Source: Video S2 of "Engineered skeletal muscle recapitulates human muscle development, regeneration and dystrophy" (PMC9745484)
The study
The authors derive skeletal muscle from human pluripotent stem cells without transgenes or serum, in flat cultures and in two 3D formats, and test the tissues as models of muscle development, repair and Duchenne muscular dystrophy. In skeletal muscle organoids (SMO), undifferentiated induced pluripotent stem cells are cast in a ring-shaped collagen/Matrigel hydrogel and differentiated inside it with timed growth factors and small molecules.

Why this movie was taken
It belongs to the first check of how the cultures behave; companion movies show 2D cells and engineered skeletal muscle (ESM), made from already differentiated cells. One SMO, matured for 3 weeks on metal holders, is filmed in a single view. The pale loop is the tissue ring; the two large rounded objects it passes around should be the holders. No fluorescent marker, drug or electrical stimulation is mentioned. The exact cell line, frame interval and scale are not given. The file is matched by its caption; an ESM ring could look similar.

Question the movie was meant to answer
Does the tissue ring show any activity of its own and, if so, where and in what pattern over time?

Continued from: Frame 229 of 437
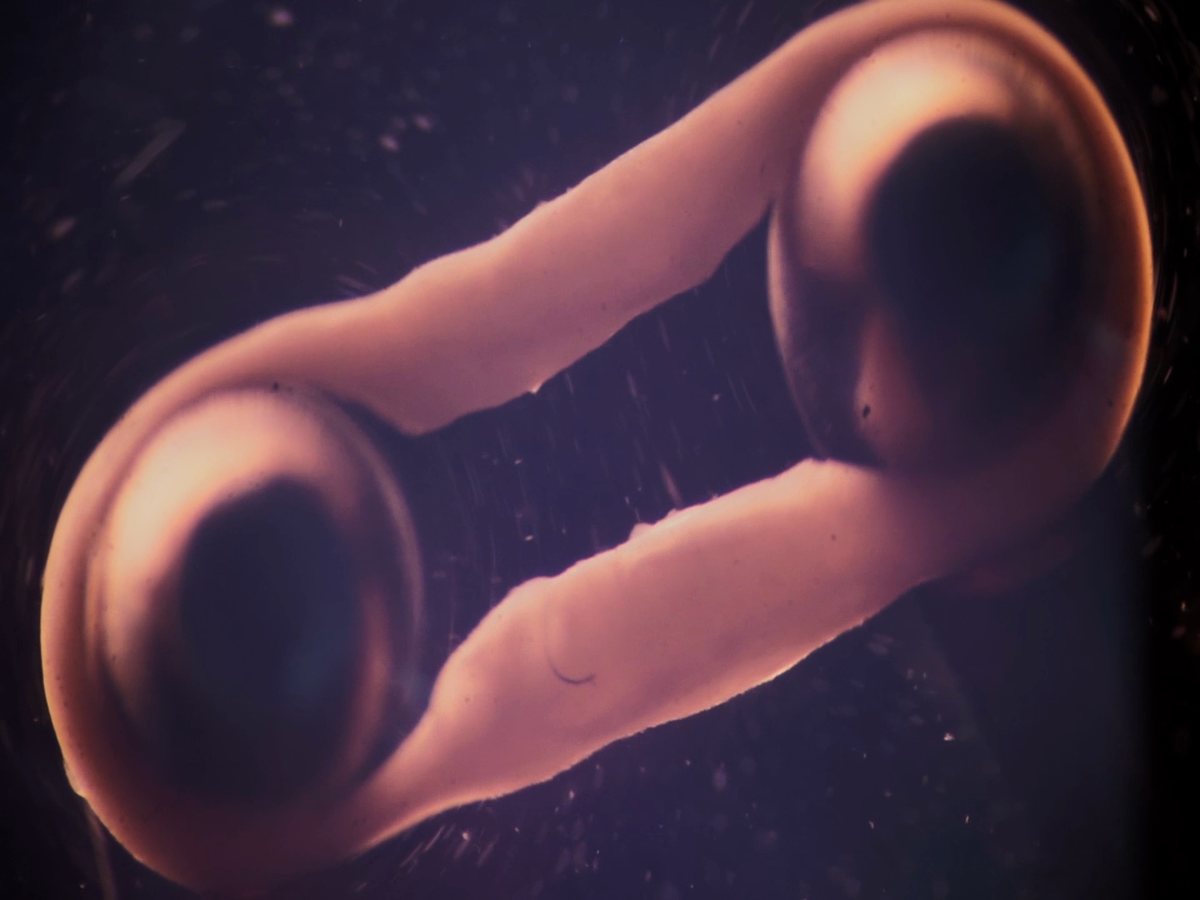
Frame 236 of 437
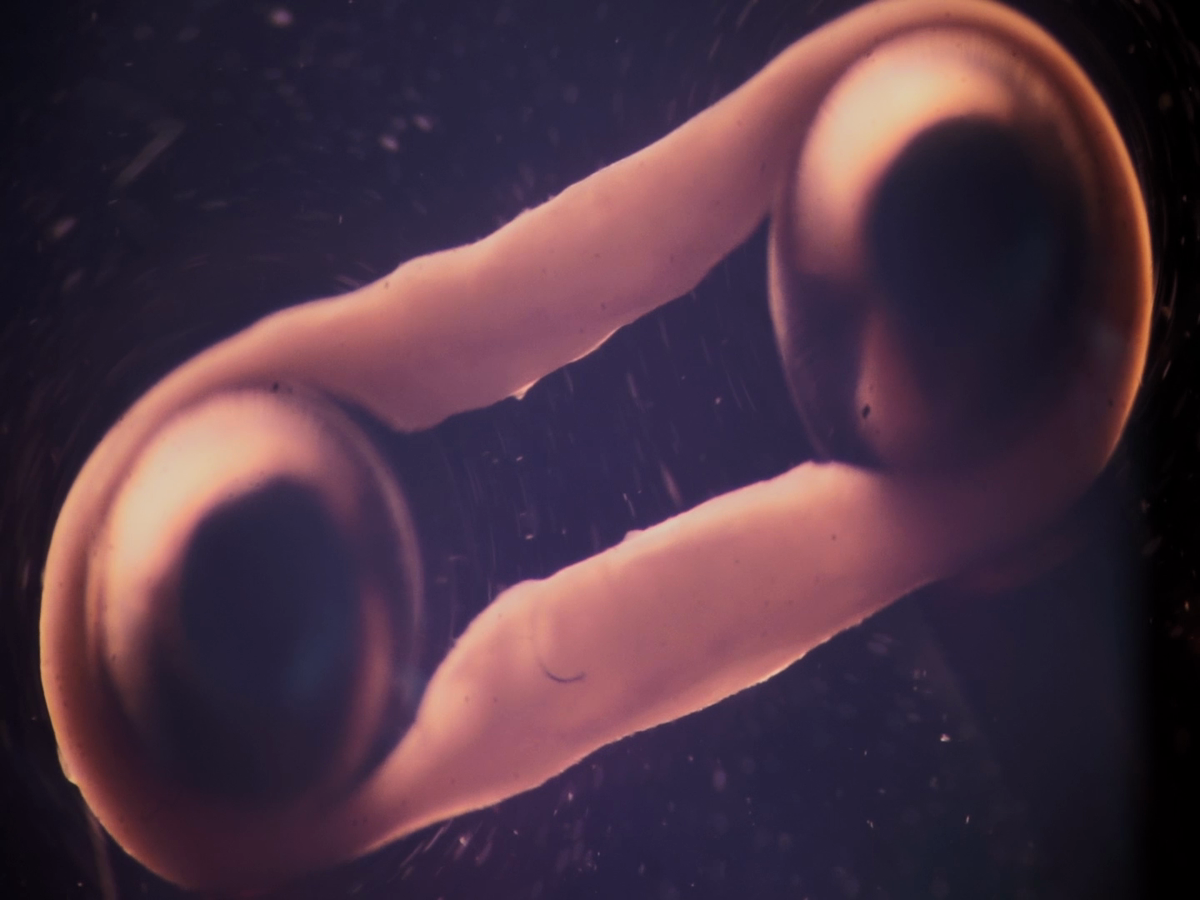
Fibres at the near-holder end of the upper arm are probably now pulling. The inward swing ends early, and the inner corner then eases back outward. The tag reverses its earlier travel and moves steadily toward the near holder. Most of this only brings it back to its resting place, as expected if fibres toward the far holder are relaxing, but it goes slightly beyond and closes on the corner by a few per cent of their resting spacing while the outer margin between them humps up.

Tissue on the outer bend of the near holder supports an active pull. It reverses too and slides around the holder past its resting place, toward the upper arm. Tag and bend thus approach each other, which recoil alone would not carry past rest.

The lower arm also shifts toward the near holder: its filament and nub move back to their resting positions lengthwise and the nub's gap to the far inner corner reopens. It reaches its outward limit about frame 231 and then begins to swing back inward toward rest. Activity may be shifting between segments along the ring, or tissue around the near holder may couple the arms. A brighter rim on the upper arm's inner edge suggests some rolling, which could exaggerate apparent shortening.

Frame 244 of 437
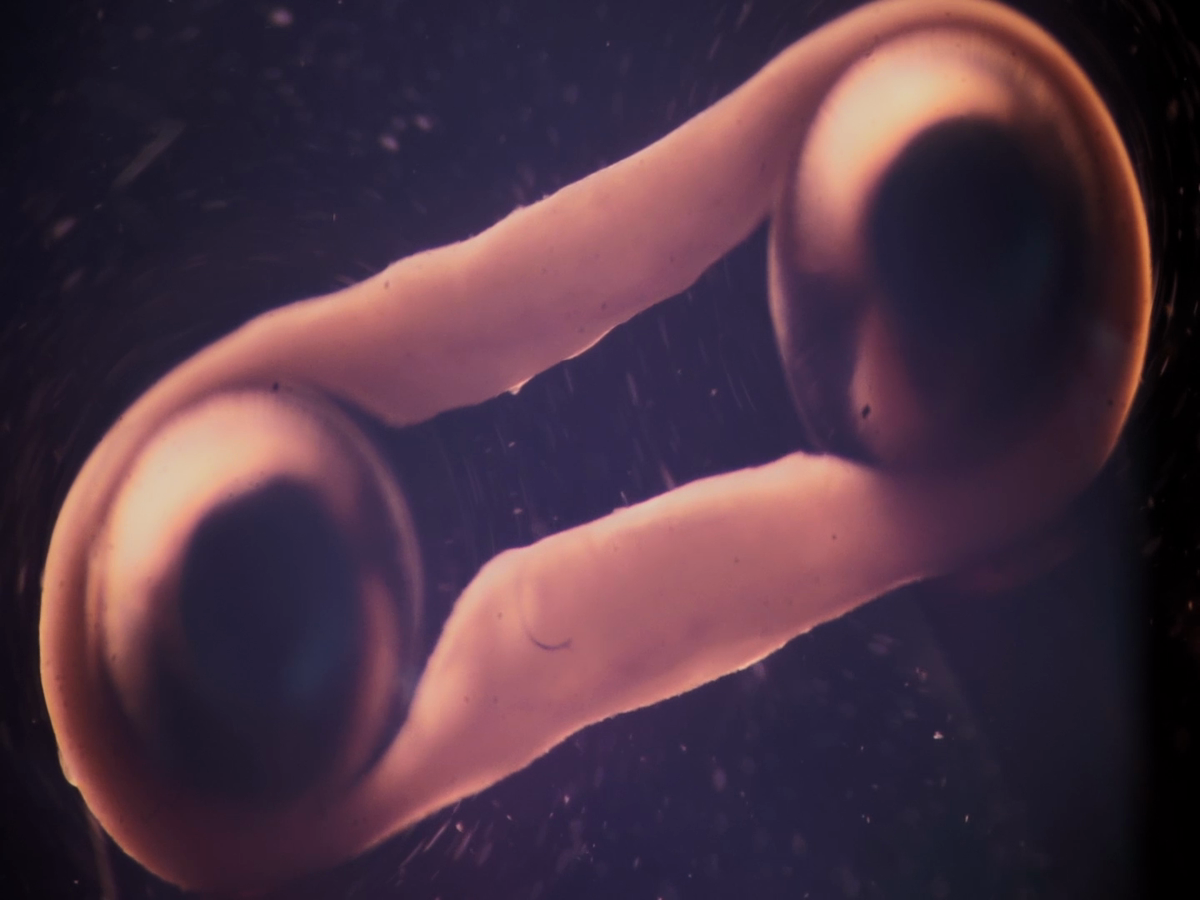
Fibres in the lower arm have probably contracted again, so the ring's spontaneous activity repeats. The filament, shoulder and outer margin start from the outward side of rest, cross the resting line about frame 238 and go on inward, slowing near the end. The first part can be recoil; the part beyond rest needs a new pull.

As in the first contraction, the free arm shortens. The inner corner beside the far holder slides toward the near holder while the filament, after a brief slip the other way, moves toward the far one, so they approach by about 4% of their resting spacing. The segment between the shoulder and the near holder lengthens again. Fibres in the free arm are therefore probably active once more, drawing tissue in from both ends, and the far inner edge looks smoother. Rolling could account for some of the change.

The upper arm eases slightly outward, and its tag creeps toward the near holder, then stops. That fits fading bending force there with a weakening pull around the near holder, where bend tissue has begun to slide back down. Its movement is much smaller than the lower arm's, arguing against drift, although some mechanical coupling remains possible.

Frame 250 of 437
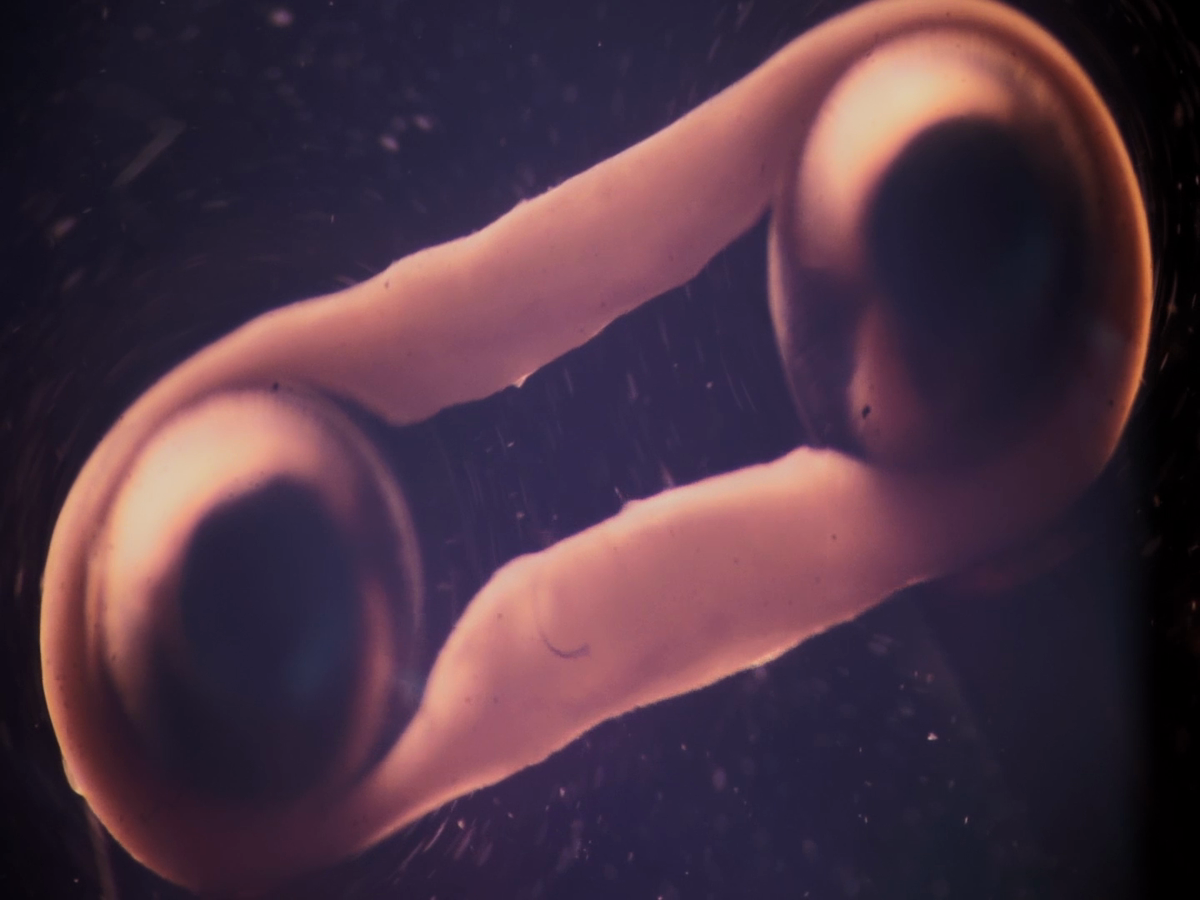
The lower arm's second contraction peaks and begins to relax, so the ring has now repeated both pull and release without applied stimulation. The filament makes only a small further inward advance, to about three quarters of the first peak, while moving steadily toward the far holder. Near the end it speeds up and swings outward with the shoulder. The free arm is shortest at about frame 247, again by about 5%, and then lengthens as cross-bridge force falls.

Release is again uneven. The far inner corner keeps rising inward after the filament has stopped, then starts back only late. The nub closes on that corner even after the filament has begun to part from it, and becomes more prominent. This resembles the first relaxation and strengthens the idea that far-end fibres pull later than those by the shoulder, although recoil compressing the tissue or slight rolling could also narrow the gap.

In the upper arm, the tag reverses toward the far holder and moves outward, passing its resting place by the end. Tissue on the near bend slides back toward the lower arm. Fading of the pull near the near holder explains the first part; going past rest suggests the upper arm's next activity is beginning.

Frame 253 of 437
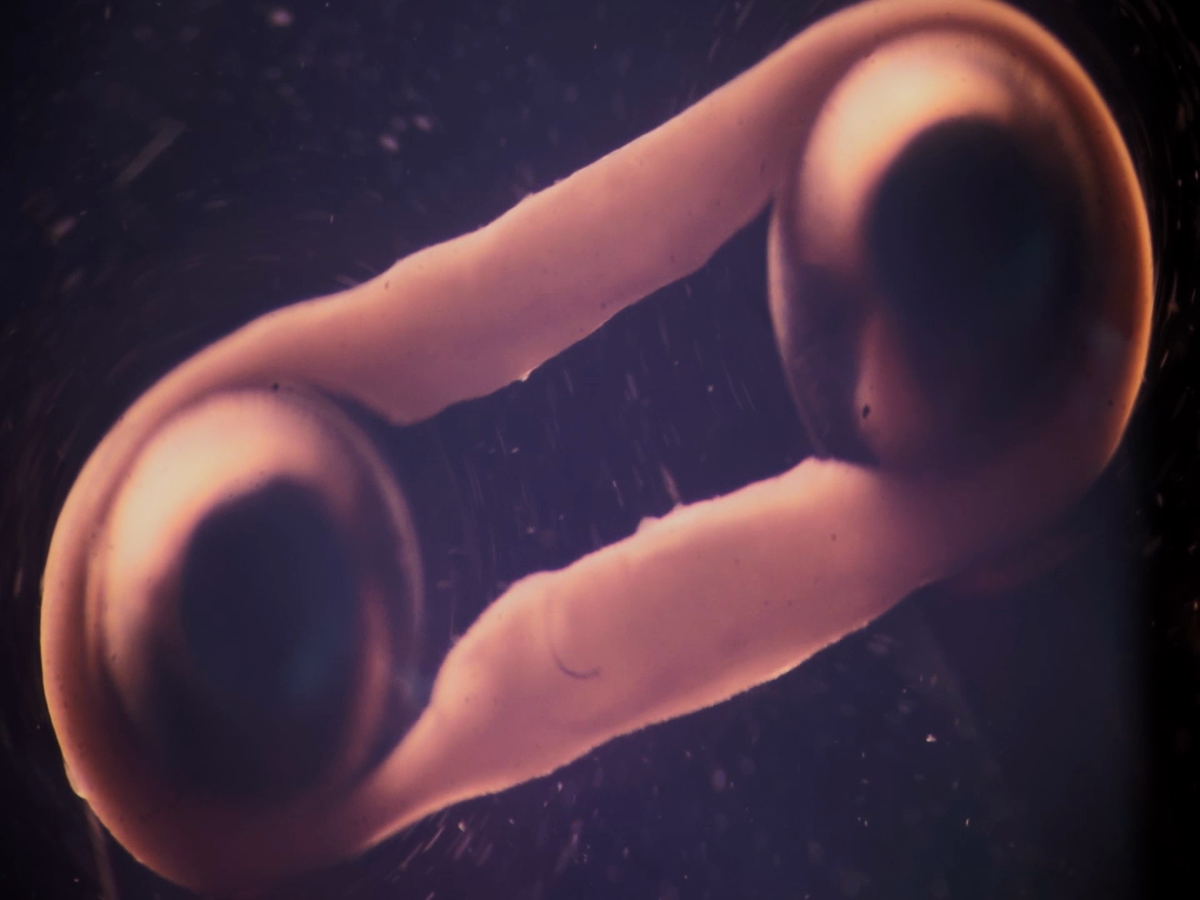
Fibres in the lower arm have let go of the second contraction, and the arm swings through its resting line and beyond. The filament, shoulder and outer margin move outward at a nearly constant high rate, crossing rest about frame 251 with no sign yet of settling. Falling cross-bridge force and recoil explain the first part; the outward overshoot, as after the first contraction, probably needs another pull, and it comes as both arms are drawn toward the far holder.

The far inner corner, which lagged before, now retreats too, moving outward and past its resting place toward its holder. The nub continues toward the far holder, its gap to the corner reaching about 6% below rest, and the inner edge crumples. As after the first contraction, late far-end shortening could cause this, though compression of slack tissue during recoil or rolling remains possible.

The upper arm's far part moves quickly toward the far holder and outward, already well past rest, and the tag follows in the same direction with a smaller shift. That is the order seen in its first activity, so fibres near the far holder have probably begun to contract again while the lower arm is still swinging.

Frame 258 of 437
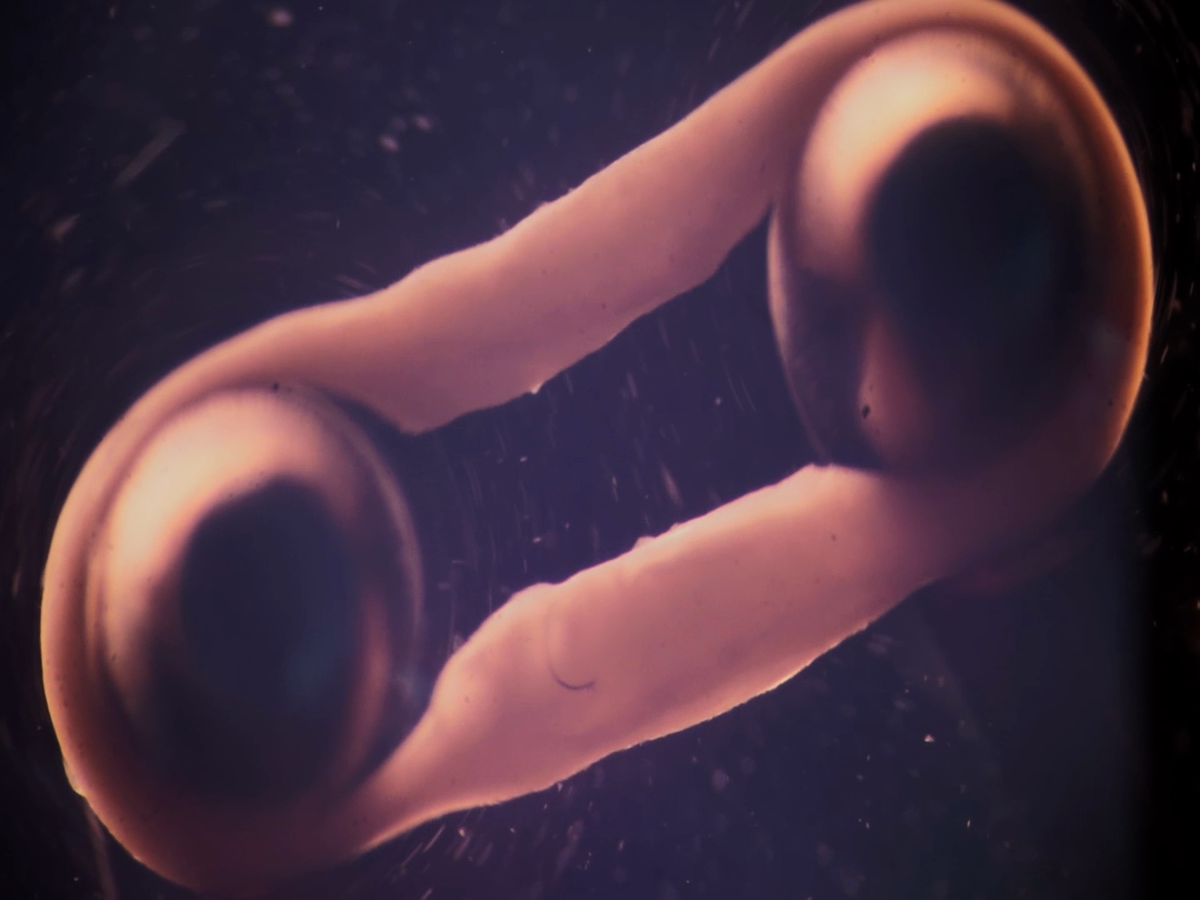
Fibres in the upper arm are contracting again, probably from the far holder inward, as the lower arm ends its outward swing, so the ring is repeating a sequence and not just isolated twitches. The lower arm's swing is fast at first, then slows nearly to a stop, well outward of its resting line by almost as much as it had bowed inward. Passive recoil would be expected to settle at rest, so the arm is probably still being pulled or twisted outward.

The upper arm's tag, already drawn toward the far holder, gains a little more in that direction. It turns inward from its outward position and crosses its resting line, followed closely by the inner corner beside the near holder; both are still moving at the end. Their spacing stays wider than at rest and hardly changes, so that piece is probably being carried by fibres shortening nearer the far holder, while the outer margin becomes wavier.

This second lower-then-upper sequence makes chance timing less likely, but cannot show whether excitation spreads or the lower arm's release mechanically triggers or drags the upper. The delay argues against immediate fluid drag, though slower coupling through the ring remains possible.

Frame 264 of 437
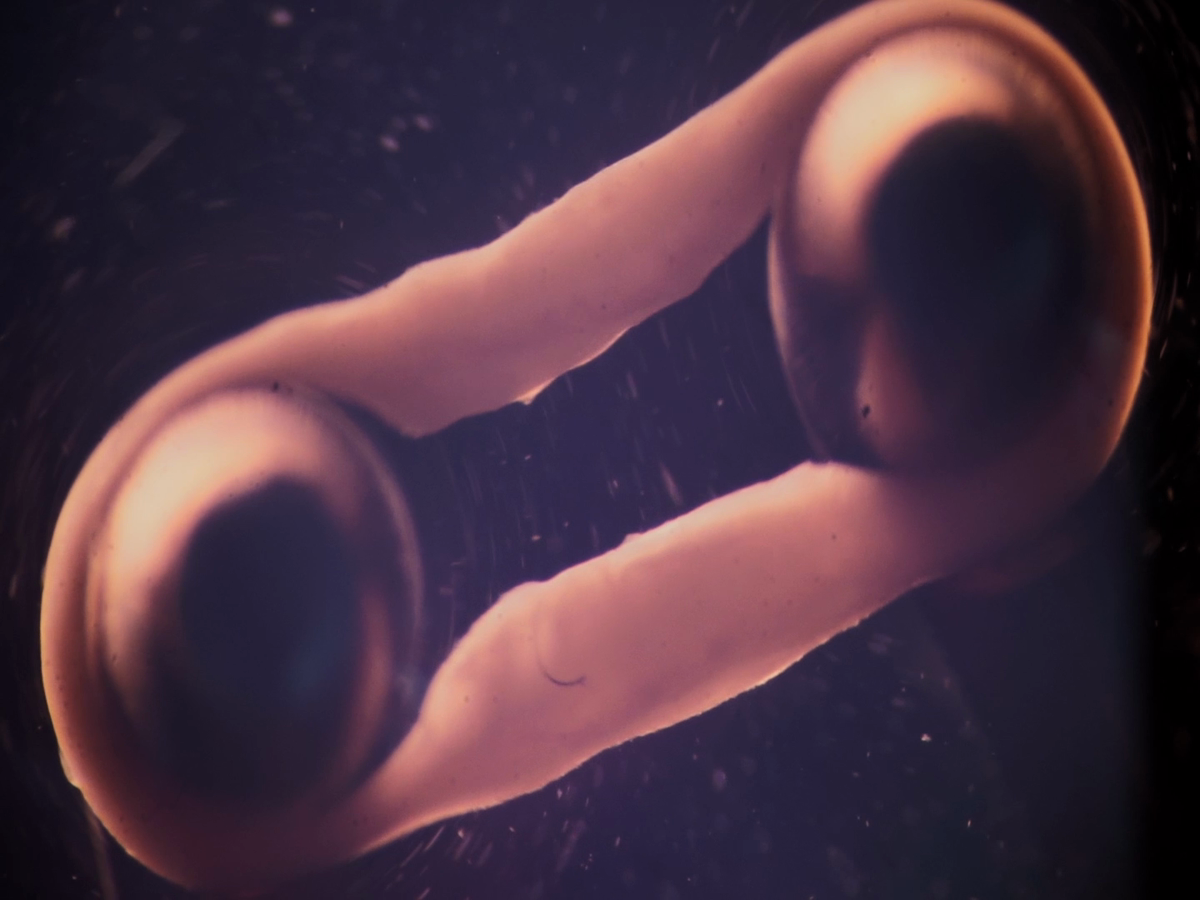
Fibres at the near-holder end of the upper arm are probably beginning to shorten again, repeating the step that followed the upper arm's first contraction. The upper arm's inward swing slows to a stop about frame 262, and its inner corner eases slightly outward. The tag turns back toward the near holder and speeds up, closing on that corner as the outer margin humps up. Much of this is still return toward rest, as relaxing far-end fibres yield, but the tag-to-corner spacing ends slightly below its resting value, and tissue on the near bend slides past rest toward the upper arm.

The lower arm starts back from its outward limit and swings slowly inward, still well short of rest. Its filament and nub were already sliding toward the near holder before the tag reversed. The nub moves more than the far inner corner, so the gap between them reopens and the crumpled edge smooths, as expected if far-end compression or late shortening is ending.

Activity around the near holder could draw on both arms, but staggered recoil around the loop would look similar. Brighter inner rims again suggest some rolling. Recurrence in the same order favours a reproducible cycle, though its trigger remains unknown.

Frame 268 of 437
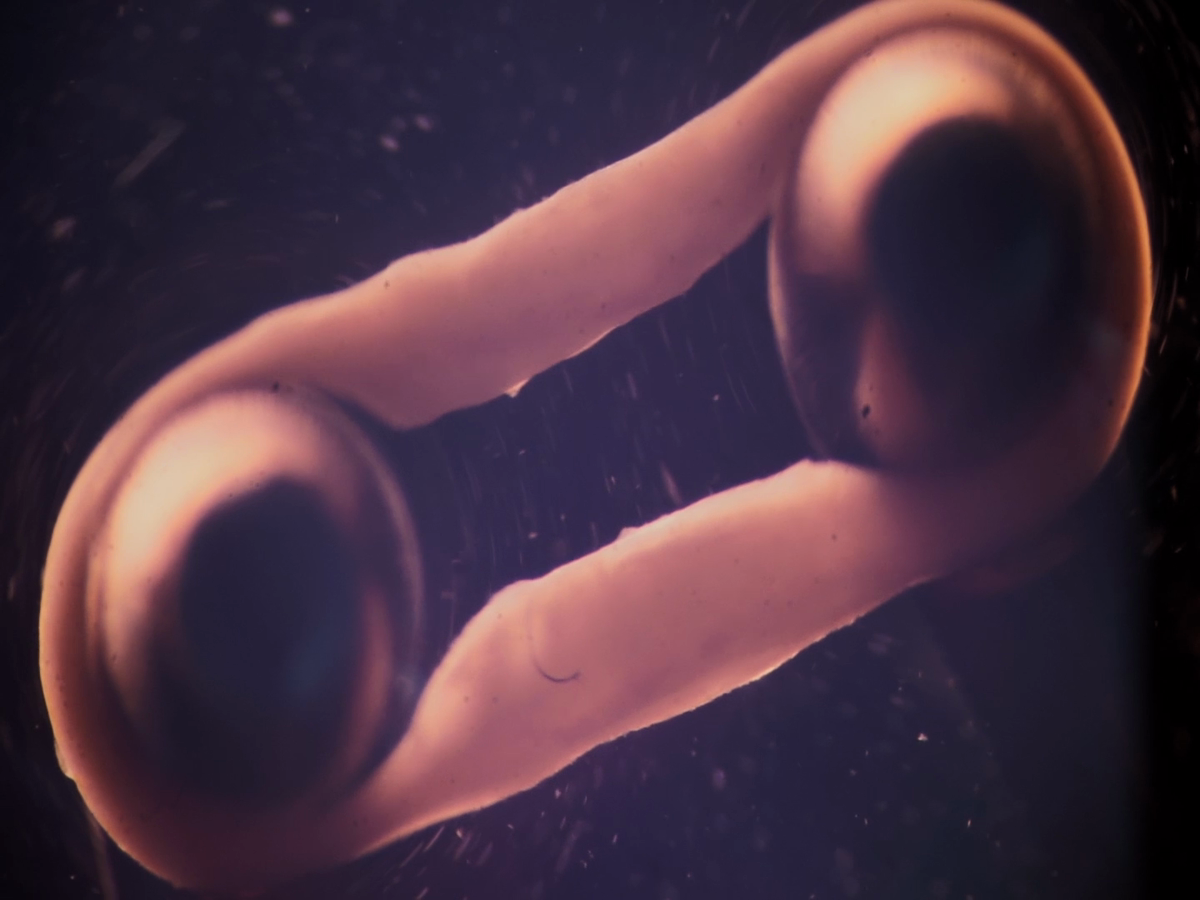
Fibres at the near-holder end of the upper arm are probably still shortening, drawing tissue in from both sides. The upper arm's tag and inner corner travel toward that holder and outward, the tag passing its resting place and closing on the corner to about 6% below their resting spacing. On the other side, tissue on the outer bend slides around the holder toward the upper arm, well past its own resting place. The pull therefore probably lies between that bend and the tag, and not at the lower arm's root. The outward swing also fits release of the upper arm's earlier bending.

In the lower arm, the filament, shoulder, nub and far inner corner all creep toward the near holder by small amounts, so the arm slides almost as one piece, as if fed around the bend into the shortening region. It also continues inward but has not yet reached its resting line, so this may be no more than return, and a third contraction cannot be claimed.

The holder stays fixed while the tissue wrapping it slides. Recoil could start such a slide, but not carry it past rest from both directions; rolling of the arm remains a possible contributor. The shared pull favours activity that passes between neighbouring segments over arms that act separately.

